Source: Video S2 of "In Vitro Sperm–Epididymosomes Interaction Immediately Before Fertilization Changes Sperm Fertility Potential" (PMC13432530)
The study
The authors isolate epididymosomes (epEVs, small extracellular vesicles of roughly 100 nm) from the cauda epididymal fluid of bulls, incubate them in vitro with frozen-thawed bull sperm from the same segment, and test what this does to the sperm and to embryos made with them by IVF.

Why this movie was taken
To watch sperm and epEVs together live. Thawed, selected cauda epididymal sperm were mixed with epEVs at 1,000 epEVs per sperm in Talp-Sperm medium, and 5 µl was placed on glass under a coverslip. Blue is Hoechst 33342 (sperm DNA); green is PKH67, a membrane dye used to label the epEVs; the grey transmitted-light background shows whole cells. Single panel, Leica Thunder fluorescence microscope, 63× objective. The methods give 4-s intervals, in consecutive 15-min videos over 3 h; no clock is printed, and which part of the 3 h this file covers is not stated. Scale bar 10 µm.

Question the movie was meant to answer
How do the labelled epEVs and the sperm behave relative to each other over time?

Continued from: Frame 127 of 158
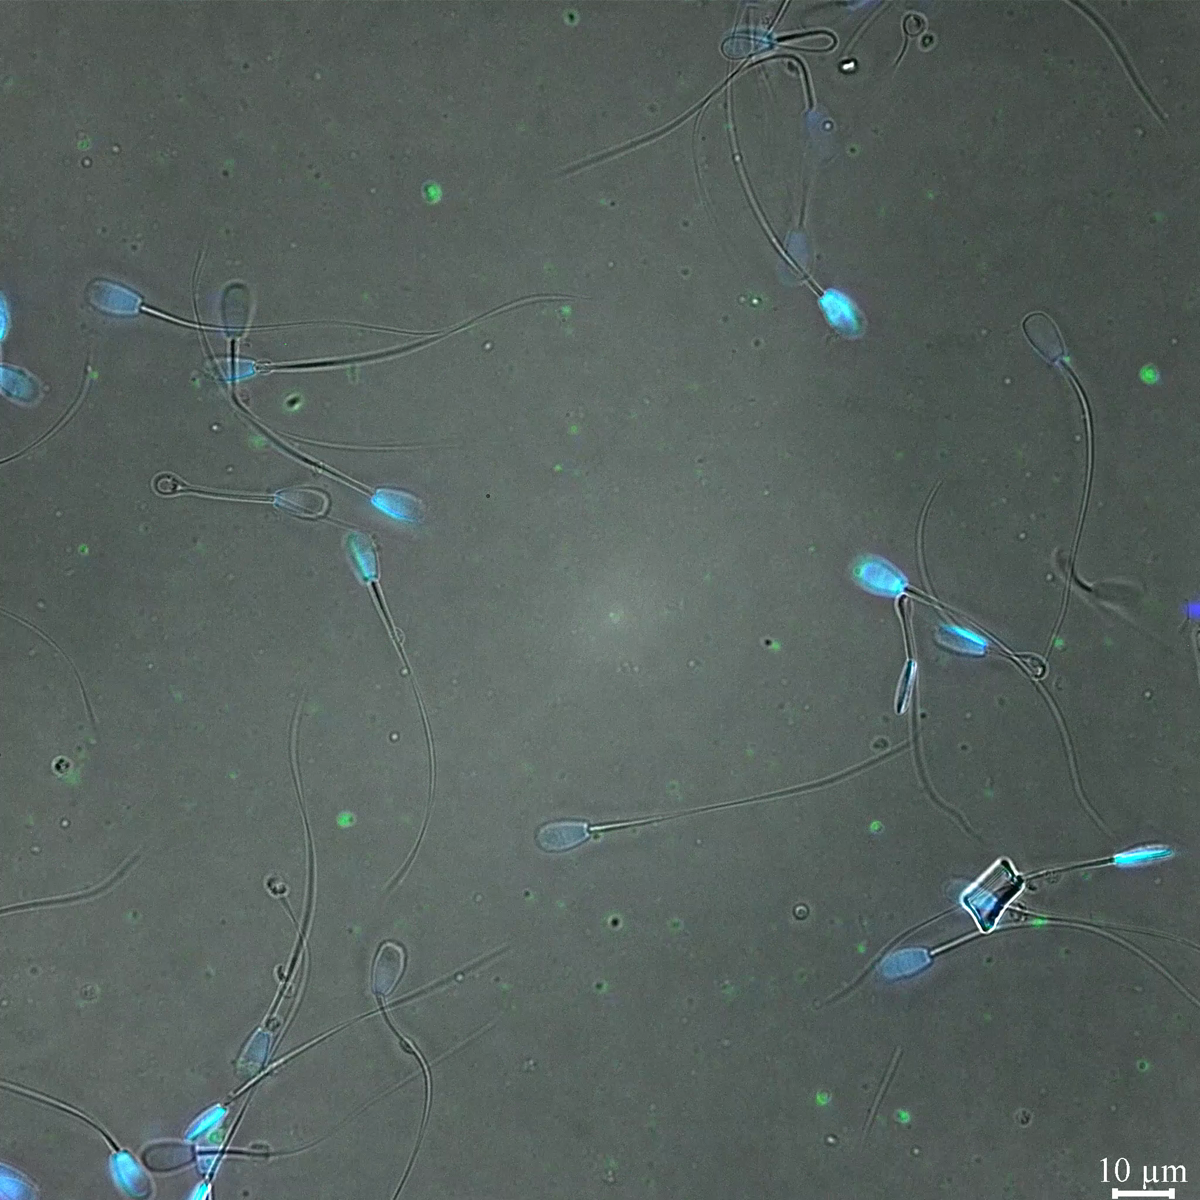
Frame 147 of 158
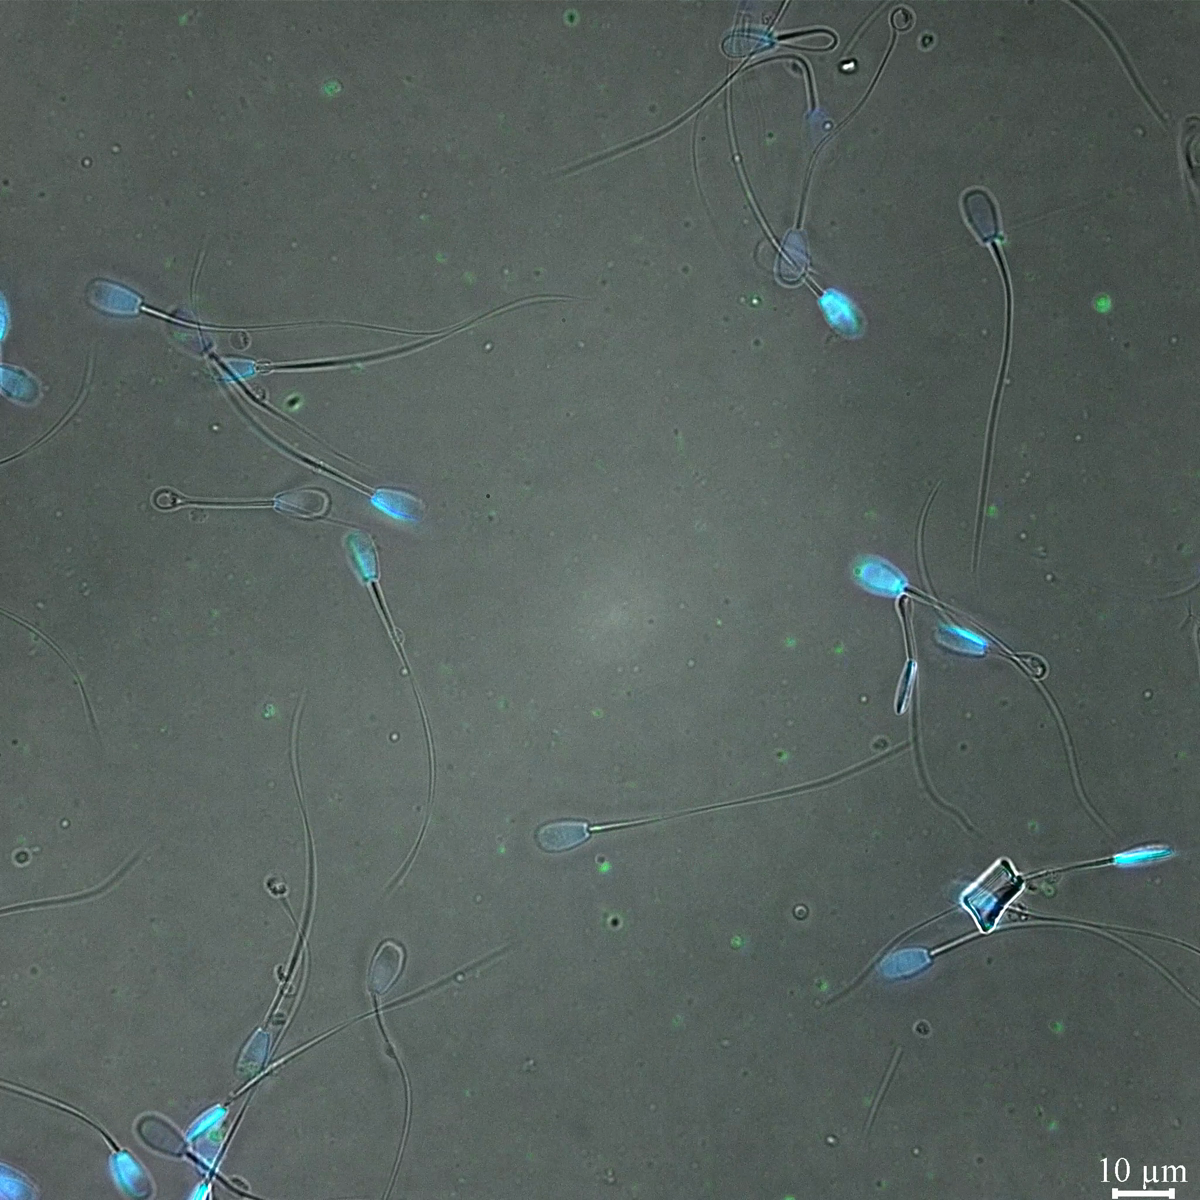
The right-hand sperm now shows its retained epEV label most clearly: a compact PKH67 spot stays on the same side of its neck for about 80 s nominally while the cell travels about 22 µm. With the head in focus and moving slowly, channel offset explains little. A tiny bead is also visible there in transmitted light, so the signal comes from a discrete particle rather than diffuse midpiece autofluorescence. It is probably an attached epEV cluster, although a dye aggregate or a remnant of cytoplasm that took up dye would look alike. The neighbouring free cluster moves only about 14 µm on a similar course, so the spot is not simply drifting at that cluster's pace. Another free cluster drifts 24 µm, so flow alone could still carry this sperm; its gradual straightening shows no clear propulsive beat.

The cluster on the lower-right flagella comes off early in the interval, moves about 5–6 µm and then lodges, dimmer, against debris between those tails. Its long stay there was therefore not lasting binding. A brighter free cluster is drifting toward the lower-centre sperm, now a few micrometres from its neck.

Motors elsewhere still work: the lower-left sperm keeps rocking and blurred swimmers cross the field. A centre-left head pivots about 8 µm, by beating or a push. The lower-left spot persists.

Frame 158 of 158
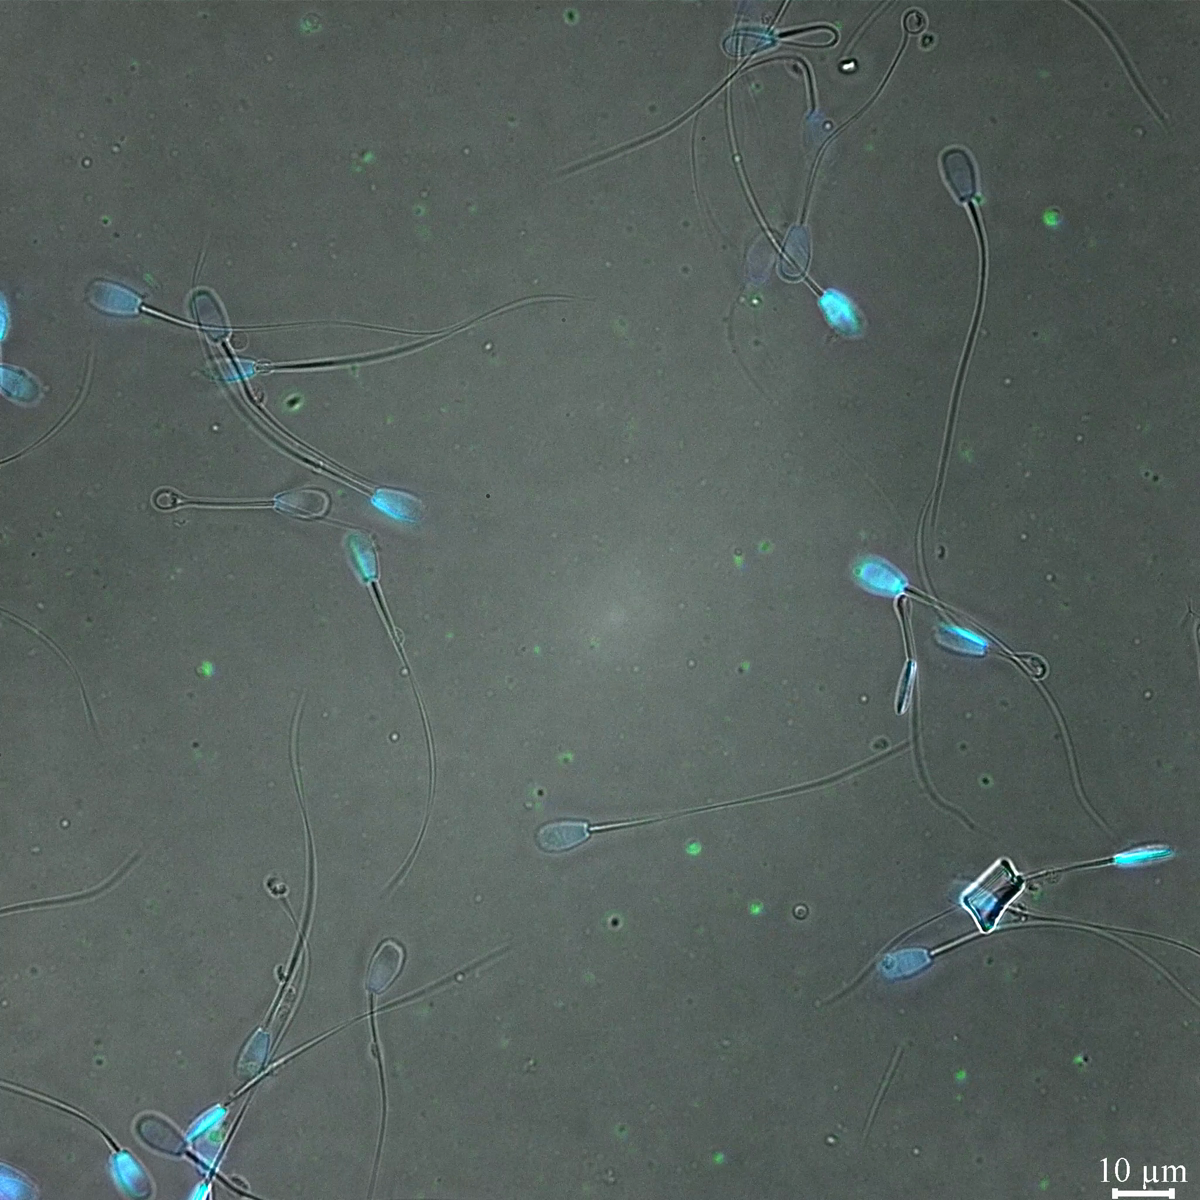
The right-hand sperm keeps its neck spot while a free PKH67 cluster gains on it, which strengthens the case for attached epEVs. Over about 44 s nominally, the neck moves roughly 7–8 µm and the free cluster about 16 µm on a similar course, so the cluster roughly halves the distance it trailed by. This reverses their earlier order of speed. A loose spot should have moved on with the current; this one stays on the same side of the neck, with no further loss of signal. The flagellum now overlaps a neighbour's tail, where contact or drag near the glass may be holding the cell back. Its lag behind the current also argues against effective propulsion.

A bright cluster drifts onto the neck of the lower-centre sperm, overlaps it and the base of the head for about 16 s, then moves off on the far side, so that encounter was transient. The lower-left spot persists. Beside the upper-right group, a blurred, weakly stained head shifts a few micrometres, probably by beating.

The movie therefore supports many brief encounters and a few lasting associations, but cannot show fusion or cargo transfer.

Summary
Cauda sperm meet epEV clusters in two ways: a few sperm swim, while slow flow, about 0.25 µm/s, carries clusters past the many stationary cells. Times are nominal, at 4 s per frame. The main case is a sperm circling in one sense with PKH67 signal: from 0 to about 48 s, again from 88 to 180 s, and from about 200 s to the end. The gaps off the field are short, so these are probably one cell. It slows from 3.6 to 3, 2 and 0.8 µm/s, is struck by another sperm near 450 s, and from about 480 s mostly drifts. From about 244 s its label is a compact spot at the neck, held through turning, collision and drift, with brief dimming when the head loses focus. Other swimmers, some more strongly Hoechst-stained, show no clear travelling label. From 0 to 72 s a bright cluster crosses a stationary head and leaves, and later clusters pass flagella and a neck, one after staying on flagella for more than 40 s. One sperm moves at about 10 µm/s near 416 s, so post-thaw motility varies widely. Spots in the lower-left cluster, at the tip of the centre-right head and, faintly, on an upper-left flagellum persist throughout. Most visible encounters are brief, with few lasting associations. Single vesicles are probably below detection, so unseen binding remains possible.

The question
The movie answers this partly. Labelled clusters mostly drift past sperm, while a few appear to stay attached. The best evidence is the neck spot (frames 62–158), with the less precisely placed label on the probable same cell before that (frames 1–10, 23–44 and 52–61). The fixed spots on immobile cells fit attachment, but several spots on bare glass are equally fixed. Contact without capture is clear in frames 10–19, 104–115 and 149–155. I see no obvious build-up of discrete spots on most heads. Neck and acrosomal positions match the midpiece and acrosome sites reported for bull sperm frozen with labelled epEVs, where dye-only controls also gave some signal (PMC13420828). Without such controls here, the movie cannot establish how often epEVs bind, nor fusion or cargo transfer.

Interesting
First, the label-carrying sperm loses speed steadily for minutes and stops beating effectively, while a fast sperm crosses the same field late on. Energy loss, light damage or drag at the glass could each explain it; the movie does not tie it to the vesicles. Confidence in the slowing is high, in any cause low. Test: track labelled and unlabelled swimmers under equal light, with and without epEVs.

Second, on several stationary heads Hoechst signal falls by about half between frames 1 and 158, while PKH67-channel signal hardly changes. The heads look relatively richer in PKH67 only because Hoechst fades, probably by bleaching, so this is no sign of gradual dye transfer. Because the steady signal does not fall with Hoechst, simple bleed-through is also unlikely; stable dye uptake or autofluorescence remains. Test: raw channel intensities, with unlabelled-epEV and dye-only controls.

Third, the coiled sperm swings its tail over 10 µm within about 8 s near frame 114, and the bent sperm above the lower-left cluster straightens its flagellum around frames 140–150. Misshapen tails may keep working motors or recover from osmotic stress. No cell is visible pushing the coiled one, but confidence is low. Test: high-speed imaging with osmolality changes and a dynein inhibitor.

